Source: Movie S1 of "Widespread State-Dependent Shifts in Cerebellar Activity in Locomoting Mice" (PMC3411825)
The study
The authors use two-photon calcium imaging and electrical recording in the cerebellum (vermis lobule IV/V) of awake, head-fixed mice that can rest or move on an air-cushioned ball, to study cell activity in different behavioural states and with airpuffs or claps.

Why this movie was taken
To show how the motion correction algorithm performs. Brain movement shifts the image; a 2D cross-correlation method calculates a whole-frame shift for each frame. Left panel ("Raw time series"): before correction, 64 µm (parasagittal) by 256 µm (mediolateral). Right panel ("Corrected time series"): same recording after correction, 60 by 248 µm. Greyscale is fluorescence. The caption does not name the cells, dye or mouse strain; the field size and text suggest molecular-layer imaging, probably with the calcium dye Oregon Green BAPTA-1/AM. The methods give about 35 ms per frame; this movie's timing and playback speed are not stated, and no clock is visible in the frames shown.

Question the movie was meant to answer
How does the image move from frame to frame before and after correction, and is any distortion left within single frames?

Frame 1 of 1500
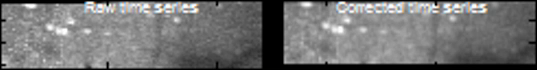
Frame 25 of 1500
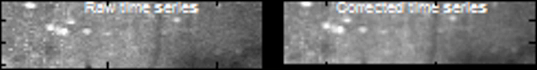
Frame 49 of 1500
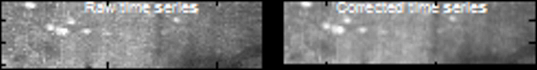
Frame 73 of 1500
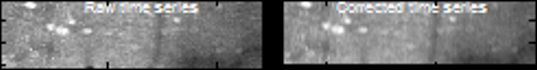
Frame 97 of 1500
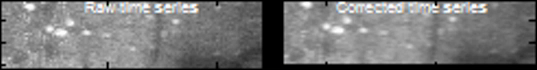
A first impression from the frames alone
Dendritic-layer fluorescence rises before the first measurable brain movement. Seen: neuropil brightens by about 7-9% between frames 43 and 49 while the bright bodies have moved no more than about 0.2 µm and do not dim. Appreciable displacement starts at about 52-58. At an assumed 35 ms per frame the lead is about 0.2-0.4 s. Known: climbing-fibre input drives calcium into Purkinje dendrites, often synchronously between neighbours. Inferred: the cerebellum may receive a movement-onset or trigger signal before the body force reaches the brain. A sensory stimulus, or muscle activity that does not yet move the brain, would look the same. The order is clear for this bout only.

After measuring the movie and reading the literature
Cerebellar tissue brightens just before one brain shift
As a mouse apparently begins to move, stripes of cerebellar tissue that look like Purkinje-cell dendrites brighten a fraction of a second before the brain shifts under the microscope, but this order is clean at only 2 of 8 brightening events and fits a movement-onset signal the same paper already reports.

What could not be tested comes first. Only every third frame was available, and Movie S1 carries no behaviour video, stimulus marker or muscle recording. The order of calcium and brain displacement can be measured to within a few frames; the cause cannot.

The observation holds for the bout reported. Neuropil is steady to frame 43, then rises by 46 (6.6% left of the band, 3.7% right) and reaches about 8% at 49. Displacement is within noise at 46, doubtful at 49 (-2.6 SD) and unmistakable at 52. The lead is 4-8 frames, or 1-5 if 49 is real: about 0.04-0.28 s at an assumed 35 ms per frame.

The brightening probably reflects calcium. It is column-like, at the 97th-99th percentile of all frames, as expected of Purkinje dendrites. Far-left tissue is flat at those frames, excluding a gain step. Adding the stripes to still frames reproduces most of the fall in image correlation, although without a calcium-insensitive channel depth motion is not closed.

As a rule, the order is weak. Motion follows brightening at 5 of 8 brightening onsets and coincides at 3, but only 2 of 8 (frames 46 and 730) began from a still brain. Random frames are labelled 'motion follows' 30% of the time. Counted from motion onsets, brightening came first at 4 of 11, 3 of 5, 6 of 12 or 5 of 9, depending on threshold; at 550 the brain moved first. Three of eight onsets fail the stripe test.

Movie S2 pairs identified dendrites with video. At its one rest-to-movement onset, dendrites light up at clip frame 47 and the body moves at 48, within synchronisation error. In S3, interneurons follow movement.

The best explanation is a climbing-fibre volley around movement onset, or after a startling stimulus, with brain displacement lagging as force builds. The paper already reports it: Fig 5D shows co-activation clustering at video-scored onset, peaking near +0.18 s, with treadmill speed climbing later, and the text calls such signals preparatory and 'triggers of locomotion'. The same figure limits the claim, since most events follow visible movement: leading brain displacement is not leading movement. A puff or clap would look the same.

Nearest opened work shows climbing-fibre activity before a lever pull, and photometry in lobule IV/V locked to rearing but not to locomotion onset. What is left as new is a mechanical clock at two clean events in one movie. Observation confirmed; movement-onset association partly supported; a signal before body force is untested.

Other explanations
1. Airpuff or clap, then startle. FOR: complex spikes about 50 ms after stimuli and over 35% co-activation within 105 ms, with or without visible twitch. AGAINST: no stimulus reported for S1. Untestable here; about 30% as trigger of the frame-46 event, same climbing-fibre mechanism.
2. Depth or in-plane motion. FOR: image correlation falls 0.985 to 0.965 at frame 46; doubtful y shift at 49; brightness correlates with displacement size (0.45) and step (0.54). AGAINST: adding stripe brightening to still frames already gives 0.969 (the simulation leaves out the bright bodies); left region flat at 46-49; frames with y above 2 px average only +2.8%. About 8%; no calcium-insensitive channel, so not closed.
3. Laser, gain or display scaling. AGAINST: left region flat. Under 2%.
4. Interneuron, parallel-fibre or glial calcium as main source. FOR: interneuron firing rises sharply at locomotion onset (Fig 8B). AGAINST: column pattern; interneuron fluorescence starts at +103±168 ms and follows movement in S3. About 8%.
5. Internal pre-movement command (a reading of cause, overlapping the best explanation). FOR: a still brain before 46 and 730. AGAINST: Fig 5D timing, mixed counts. About 10-15%.

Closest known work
Nearest: PMC3411825 (source, opened): same lobule, same signal, onset co-activation, preparatory reading, treadmill lag. Left as new: only the use of brain displacement as the clock, at a few events.
PMC10492837 (opened at passages): two-photon Purkinje dendrites in a lever-pull task; climbing-fibre activity related to pull speed precedes the pull, some over 300 ms before. Same: lead over movement. Differs: trained forelimb task, no brain-shift timing.
PMC9220032 (opened at passages): climbing-fibre photometry in vermis lobule IV/V, synchronous with onset of rearing and tiptoe standing, but locomotion onset not directly correlated. Differs: freely moving, bulk signal; its locomotion result speaks against a general locomotion-onset signal.
PMC6794365 (search result only, not opened): delayed complex spikes and movement onset time after conditioning.
Two searches for brain-motion timing found nothing on point.

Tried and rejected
Laser or gain step: rejected. Position-dependent brightness: y correlation 0.09, but displacement size 0.45 and step 0.54. Depth shift: mostly explained by simulated stripe brightening, not closed. My earlier 'five of eight onsets repeat the order' was too broad: most had motion shortly before, and 559 follows motion at 550; narrowed to 2 of 8 clean. The p=0.0007 for more motion after brightening tests association, used an onset set chosen by threshold, and does not show that calcium comes first. Whole-movie correlation of brightness increase with later motion is weak (peak 0.24 at +6 frames). The S2 frame-49 jump of 5.83 is likely partly a keyframe artefact and was not used for timing. My first text gave the frame-46 rise as 4-7% on two sides; the left side rises 6.6% and the right 3.7%.

